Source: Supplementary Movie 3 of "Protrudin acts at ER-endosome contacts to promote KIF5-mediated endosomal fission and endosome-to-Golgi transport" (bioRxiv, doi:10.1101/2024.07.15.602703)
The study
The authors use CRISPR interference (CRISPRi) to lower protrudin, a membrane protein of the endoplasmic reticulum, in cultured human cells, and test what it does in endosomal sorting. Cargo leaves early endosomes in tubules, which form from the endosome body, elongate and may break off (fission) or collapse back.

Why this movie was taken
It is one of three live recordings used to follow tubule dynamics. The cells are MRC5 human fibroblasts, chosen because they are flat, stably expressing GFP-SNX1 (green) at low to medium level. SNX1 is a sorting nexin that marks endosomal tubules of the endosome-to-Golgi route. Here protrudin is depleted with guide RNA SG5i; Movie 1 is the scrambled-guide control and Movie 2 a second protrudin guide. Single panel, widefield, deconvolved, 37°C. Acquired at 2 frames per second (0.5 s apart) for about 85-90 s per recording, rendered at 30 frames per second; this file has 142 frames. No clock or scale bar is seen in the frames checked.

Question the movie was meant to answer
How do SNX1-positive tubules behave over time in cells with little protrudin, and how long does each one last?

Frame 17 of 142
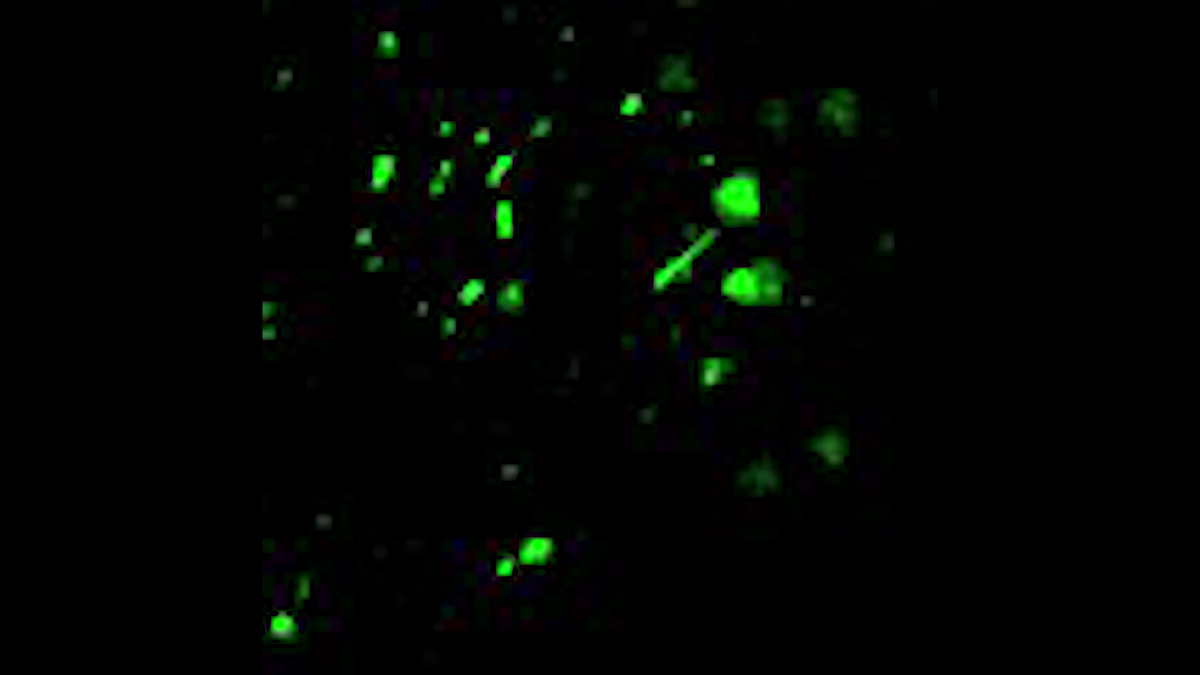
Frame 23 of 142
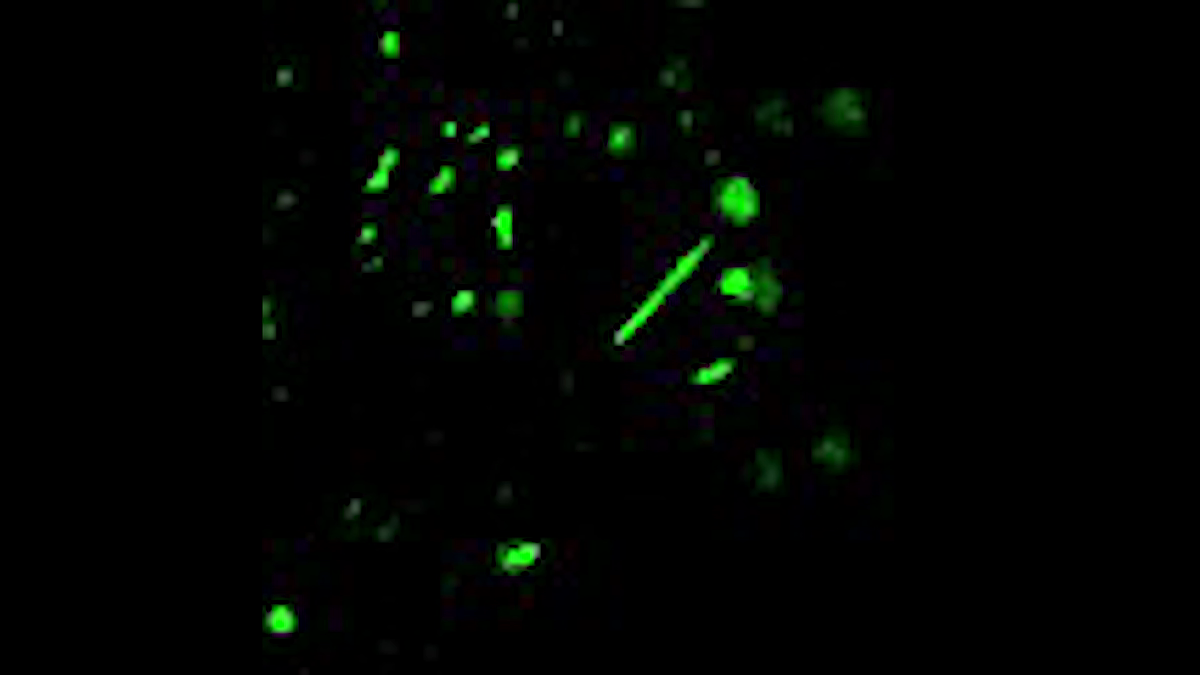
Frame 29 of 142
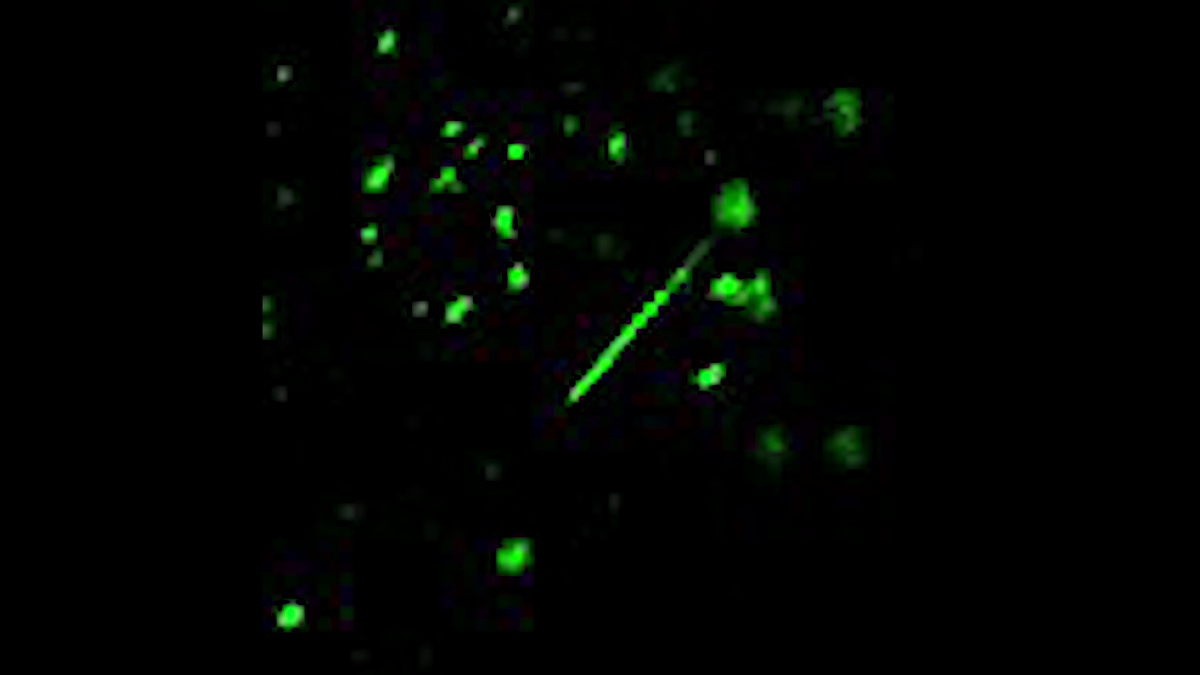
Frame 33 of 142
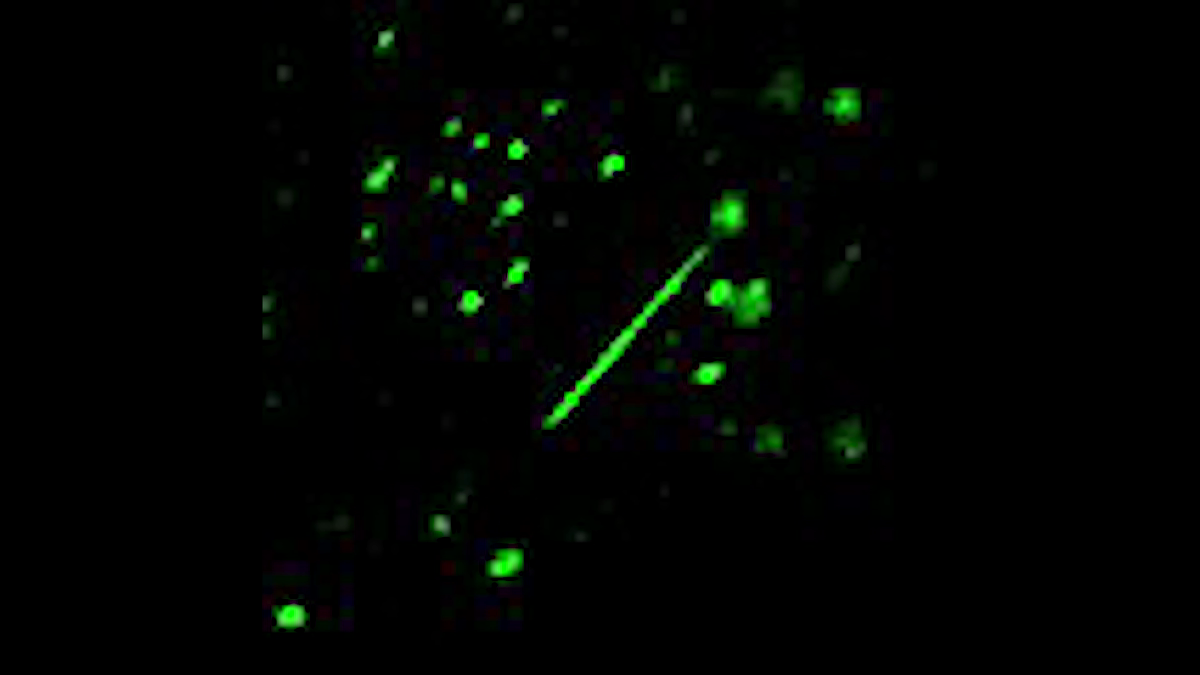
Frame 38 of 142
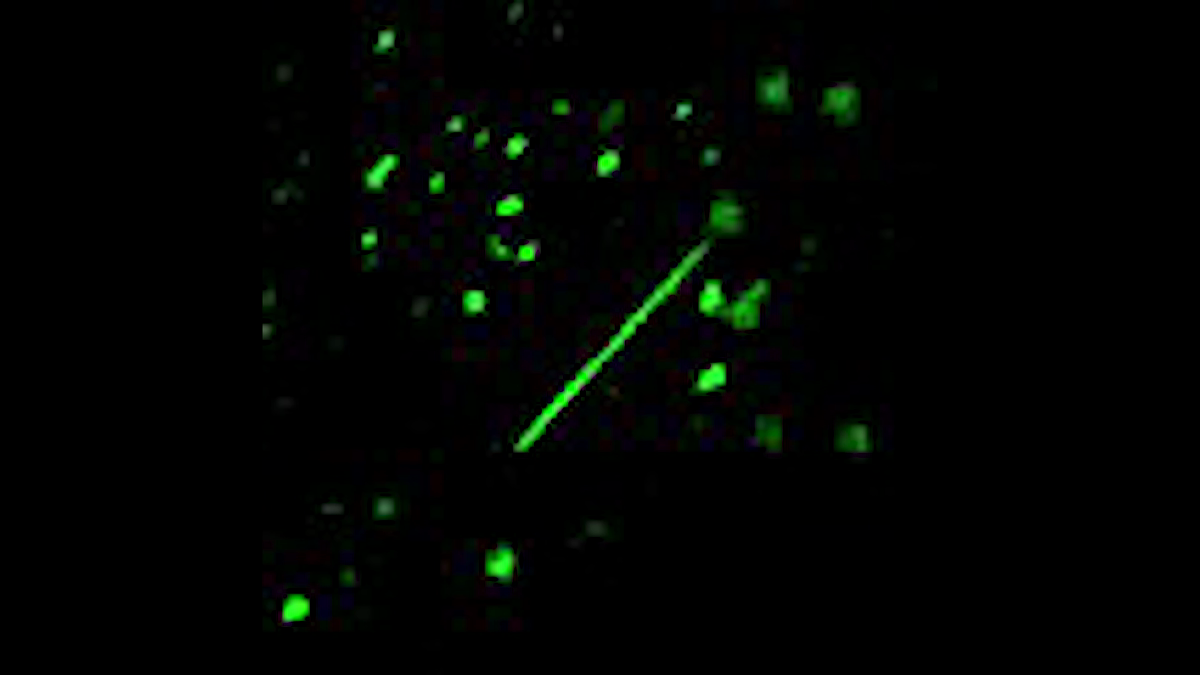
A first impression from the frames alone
SNX1 coat moves outward as a fixed-length block, then new coat fills in from the neck. Seen: between frames 23 and 25 the bright SNX1 stretch moves outward by about as much as its tip advances, while its own length hardly changes. A dim segment opens behind it (25-29), and by 33 SNX1 reaches almost to the body again. If SNX1 diffused freely, the whole tubule should thin or even out. Inference: the coat is a slowly exchanging scaffold carried with the pulled membrane, and new SNX1 assembles mainly at the base once pulling slows. This goes further than 'coat lags membrane' because it predicts where subunits are added. Local defocus at the neck is the main rival, but it would not by itself explain the matched movement of tip and proximal coat edge.

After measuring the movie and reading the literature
Bright SNX1 stretch travels with the tubule tip
In 2 of 2 long endosomal tubules (two protrudin-depleted cells), a dimmer SNX1 stretch opened next to the endosome while the brighter outer part kept a nearly fixed length for some seconds, and in one of them the dim stretch vanished twice when the tubule snapped back; what causes the dimming, and where new SNX1 is added, is untested.

SNX1 coats the tubules through which cargo leaves endosomes for the Golgi. The reader saw the bright SNX1 stretch of a long tubule move outward as one piece, with a dim stretch behind it that refilled, and proposed a block of coat carried outward with new coat added at the neck. The tests that would decide this, a membrane label and a bleached or converted band, are not available. The one motion test possible, interior texture, found no pattern moving with the tip, though clipping limits it.

The dim stretch is real. Beside the endosome, signal falls to about one third between frames 23 and 30 while the outer part stays bright. The matched movement holds in frames 25-31, later than stated: the tip advances 63 pixels (1.5 um) while the bright stretch stays 135-151 pixels, about 3 um. At lower levels the bright stretch lengthens, so the front is graded. In frames 23-25 it lengthens too.

Addition at the neck is not shown. Signal returns in about 1.5 s (frames 31-34), in all proximal zones together while the block's base dims. Tip speed had dropped 2 s earlier and does not change then. The endosome body brightens and sharpens at the same frames, so local refocusing may contribute. SNX1 on the tubule rises throughout.

The pattern is seen in 2 of 2 long tubules. In Movie 2, with another guide, the dim part vanishes at 2 of 2 snap-backs and reopens between them. A fixed out-of-focus zone would stay in place. Frame to frame, proximal brightness follows the tip rather than the endosome ring. But after each snap the whole remaining tubule is bright, so block length is not measured independently; at the stricter level it shrinks during re-extension; and in frames 66-89 the front moves about twice as fast as the tip.

My reading, at about 45%, is that an outer dense domain rides with the tip and SNX1-poorer tubule is paid out and reeled in. Tension thinning the proximal tube gives much the same picture.

The control has only short tubules, so no link to protrudin can be made. In the passages read, the paper measures only duration; Fig. 2D shows both tubules without comment on coat position. The nearest paper opened is on scaffolded and bare tube segments under extension in vitro (PMC5576516); what is left as new is a reversible case with SNX1 in cells.

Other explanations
(a) Local defocus or tilt of the neck (about 25% as main cause in the main movie). For: the body's peak drops 164 (fr 25) -> 130 (28) and rises to 166-173 (32-33), its radius shrinking 12.8->11.8, as the neck refills; zone 85-110 versus body peak r 0.54, frame-difference r 0.49, block r -0.41. Against: zone 50-85 gives only r 0.29 and frame-difference r -0.04; a neighbouring endosome and a lower spot keep steady peaks; dim neck does not broaden consistently; in Movie 2 frame-to-frame dimming follows the tip (r -0.62), not the ring (0.10), although the levels correlate with both (tip -0.57, ring 0.41).
(b) Tension thins the proximal tube or dilutes its coat, with no true block (about 25%). Fits the reversibility, the graded front and the changing dense length in Movie 2; predicts that a membrane marker dims too. Not separable with SNX1 alone.
(c) Limited SNX1 supply from the body. For: body signal falls about fourfold while the tubule gains. Alone it does not explain instant recovery on snap-back.
(d) Clipping or compression. Clipping makes the bright part look uniform and may hide gradients in it; the dim segment is below clipping and present in successive frames.

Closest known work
Nearest opened: PMC5576516 (Simunovic 2017; passages): tubes with BAR scaffold and bare parts; extension thins and tenses the bare part, motors can pull scaffolded tubes. Same: scaffolded stretch plus less-coated stretch under pulling. Differs: in vitro, endophilin/centaurin. Left as new: in cells, an SNX1-dense outer part with a dimmer proximal part that reverses on snap-back (2 tubules, 1 with snap-backs). Abstracts only, not opened: PMC9303997 (friction-driven scission by IST1/CHMP1B), PMC2714578 (SNX5/SNX6 and dynactin), PMC5412567 (spastin-IST1 and tubule fission). Searches in checks gave no title or opening reporting a fixed-length SNX1 domain travelling with the tip.

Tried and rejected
A first texture correlation seemed to show interior pattern moving with the tip, but with the ends masked the peak sat at zero shift; a synthetic advecting texture was detected by the same method (clear in frames 21-30, weaker in 31-40). Clipping and the pixel grid limit this. Peak-based green edges were too clipped. Frame 42 dropout in the kymograph is my line fit merging with a bend. Movie 2's tip is bent near frame 90, which the straight fit does not follow, so tip position there is approximate. I first read the refill as spreading from the block to the neck; the zone data show all zones recovering together, so that is withdrawn. The end tubule of the main movie shows a dim gap by the body at frame 142, not measured. The main-movie retraction at frames 46-47 (sum 487k->393k) was not analysed further.

